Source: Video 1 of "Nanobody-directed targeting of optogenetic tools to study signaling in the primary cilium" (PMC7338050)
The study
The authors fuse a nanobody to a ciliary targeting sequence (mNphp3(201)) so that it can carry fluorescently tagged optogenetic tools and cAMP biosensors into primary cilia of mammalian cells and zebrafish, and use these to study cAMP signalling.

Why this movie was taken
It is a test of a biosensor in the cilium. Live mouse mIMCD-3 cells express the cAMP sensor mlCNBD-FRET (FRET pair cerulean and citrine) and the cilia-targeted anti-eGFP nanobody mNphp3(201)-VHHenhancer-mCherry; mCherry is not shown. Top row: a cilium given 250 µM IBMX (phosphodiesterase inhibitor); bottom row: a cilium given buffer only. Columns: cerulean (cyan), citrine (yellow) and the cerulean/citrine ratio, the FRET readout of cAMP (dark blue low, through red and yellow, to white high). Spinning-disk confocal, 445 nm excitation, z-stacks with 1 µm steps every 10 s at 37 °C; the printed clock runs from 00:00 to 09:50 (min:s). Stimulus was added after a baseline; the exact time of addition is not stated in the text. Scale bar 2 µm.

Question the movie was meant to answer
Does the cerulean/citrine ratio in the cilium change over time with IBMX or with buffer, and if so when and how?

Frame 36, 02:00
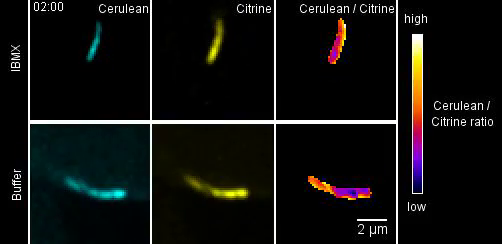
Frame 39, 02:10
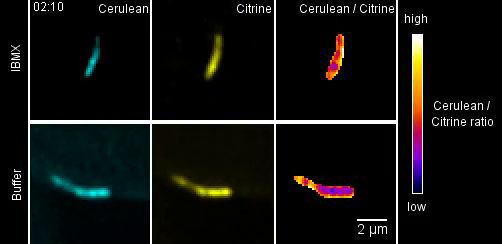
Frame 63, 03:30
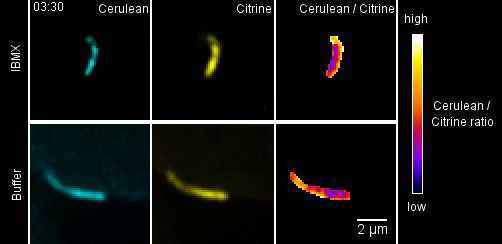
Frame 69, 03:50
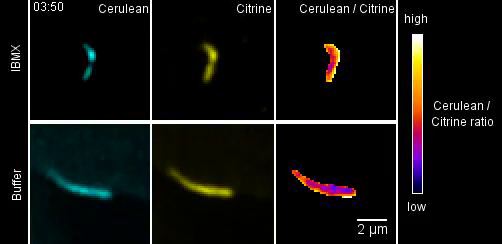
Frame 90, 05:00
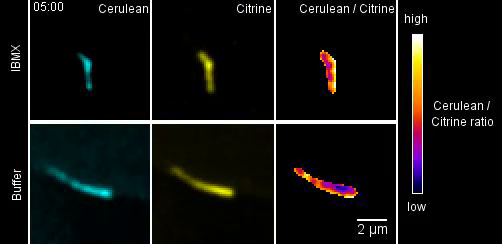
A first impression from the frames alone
The high-ratio end is probably the same physical end of the cilium throughout, carried through the fold. The notes name the ends by position (upper end high before 06:00, lower half high after). If the shaft is followed through the arch at 06:00 and its straightening at 06:10, the bent-over upper end becomes the lower end, and the brighter low-ratio limb becomes the upper end. The higher ratio then stays mainly with one dim end from about 02:00 to 09:50, with short reversals (02:10, 06:20, 08:30-08:40). A feature that follows the cilium through a large change of direction is harder to explain by a fixed optical offset or by random flicker. Freely diffusing cAMP should not sustain such a difference along a shaft this short. More likely causes are low sensor signal at that end, uneven donor and acceptor signal (perhaps from how the nanobody binds the two fluorophores), or tilt with a focus difference between channels. A local cAMP difference kept up by a source at one end and a sink at the other is possible but unlikely. Unlike the buffer cilium, this one has almost no visible cell background, so background is a weaker explanation here. The 10 s gap between 06:00 and 06:10 leaves some doubt about which end is which.

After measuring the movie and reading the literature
Warm-coloured cilium end follows the fold, probably optical
In the single IBMX-treated cilium filmed, the end that reads as higher cAMP stays the same physical end when the cilium swings over, but the single untreated cilium shows a larger end difference and, once the treated cilium is straight again, no clear difference is left after allowing for brightness and offset.

This rests on one IBMX cilium and one buffer cilium. The tests that would settle the cause (raw stacks, a base marker, a cAMP-insensitive sensor) cannot be run on this file.

Seen: the warm-coloured end keeps its identity through the fold. Keeping the end labels beats swapping in all 59 steps, including 06:00 and 06:10 (about 10 px against 35 px). That end reads higher in 42 of 48 time points after 02:00, and the difference grows from 0.03 to 0.08 and 0.10 of the colour scale. Flicker or a fixed camera shift alone does not explain it. It is not always the dimmer end: for much of 03:40-05:00 it is as bright or brighter.

The end difference is not specific to IBMX. The buffer cilium has a larger one, in 46 of 48 points after 02:00 and from its first frames. In both cilia the ratio rises as citrine dims, as unequal channel offsets would give. The slope of cerulean on citrine, which ignores constant offsets, shows little difference between ends. I checked that this measure could see one: adding a difference of the displayed size moves it to about 0.39, while the data give 0.07-0.08.

Some measurements go the other way. After allowing for brightness, the excess at this end is positive in 36 of 48 points after IBMX but only 2 of 12 before. The offset-free slope also shifts toward this end after IBMX, by about half the injected amount, and does not rise in buffer. How much brightness explains depends on the predictor: citrine explains most of the late difference, total or cerulean intensity half or less. So a smaller, local response is not excluded.

I still favour an optical cause, at about 65%. The leftover goes with kink, foreshortening and limb width, and after 08:00, when the shaft is straight, it falls to 0.02 with no consistent slope difference. That link is a correlation in one cilium; kink does not track the excess in buffer, and a channel-focus difference, tested by widths, was not supported. Free cAMP should even out along 3 um in well under a second (inference from diffusion values).

The paper plots one ratio per cilium and does not discuss ends, though Fig 4H and Fig 4 supplement 1H show the warm end in both cilia. False gradients in dim parts of ratio images are established. The same sensor showed regional kinetics in sperm flagella. What is left as new is only the tracking of one warm end through a fold, in one cilium.

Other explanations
Real cAMP or sensor-response difference at A after IBMX (about 12%): for, items (a) and (b) above, and A rises 0.12-0.16 while B rises 0.07-0.08, near the 0.05-0.08 of the buffer cilium. Against: one cilium; offset-free effect well below the injected one; nothing clear once straight; diffusion over about 3 um at 136-780 um2/s takes well under 1 s (inference).
Uneven donor/acceptor from nanobody binding (about 8%): the paper shows fluorescence up 2.6x for cerulean and 1.85x for citrine, p = 0.1. A fixed mix should show before IBMX, when the adjusted excess was negative.
Fixed camera shift alone (about 5%): a shift of about 0.5 px is measured and modelled, but the end difference survives reorientation.
Cell background (about 4%): plausible for buffer, little visible here.
Random flicker (about 3%): 42 of 48 points share a sign, intervals exclude zero.
Channel-dependent focus alone (about 3%): width test negative.

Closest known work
Nearest for the explanation: PMC8418531 (opened), which shows false ratio gradients where biosensor signal is low; same class of effect, but at cell edges with Rho-family sensors. Nearest for the biology: PMC4811770 (opened), same sensor, different cAMP kinetics in sperm midpiece and principal piece; for primary cilia only FRET by acceptor bleaching in the passages read. PMC10226274 (opened): review, cAMP diffusion probably too fast to resolve by FRET along a 3-8 um cilium. PMC6484033 (opened): cilium against cytoplasm, not ends. PMC7105448 (opened): cilium and basal-body fluctuations. PMC7940315 (not opened): CiliaQ. Left as new: only that, in one IBMX cilium, the warm end keeps its identity through a fold; no paper on an end difference in a primary cilium after IBMX came up.

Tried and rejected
A 2-px panel offset was found and removed; an early registration run was contaminated by on-screen text and not used. Summed displayed cerulean/citrine (A 0.71, B 0.74 after 06:00) goes against A being higher, but display clipping biases it. Predicting the end difference from intensity gives different answers by predictor: citrine is the ratio's denominator and cerulean its numerator, so both are biased. Channel-dependent focus was tested by channel widths and not supported. The injection test has little power in the buffer cilium by least squares (after 02:00, injected intervals include zero). Saturation is minor (<0.4% of IBMX pixels).

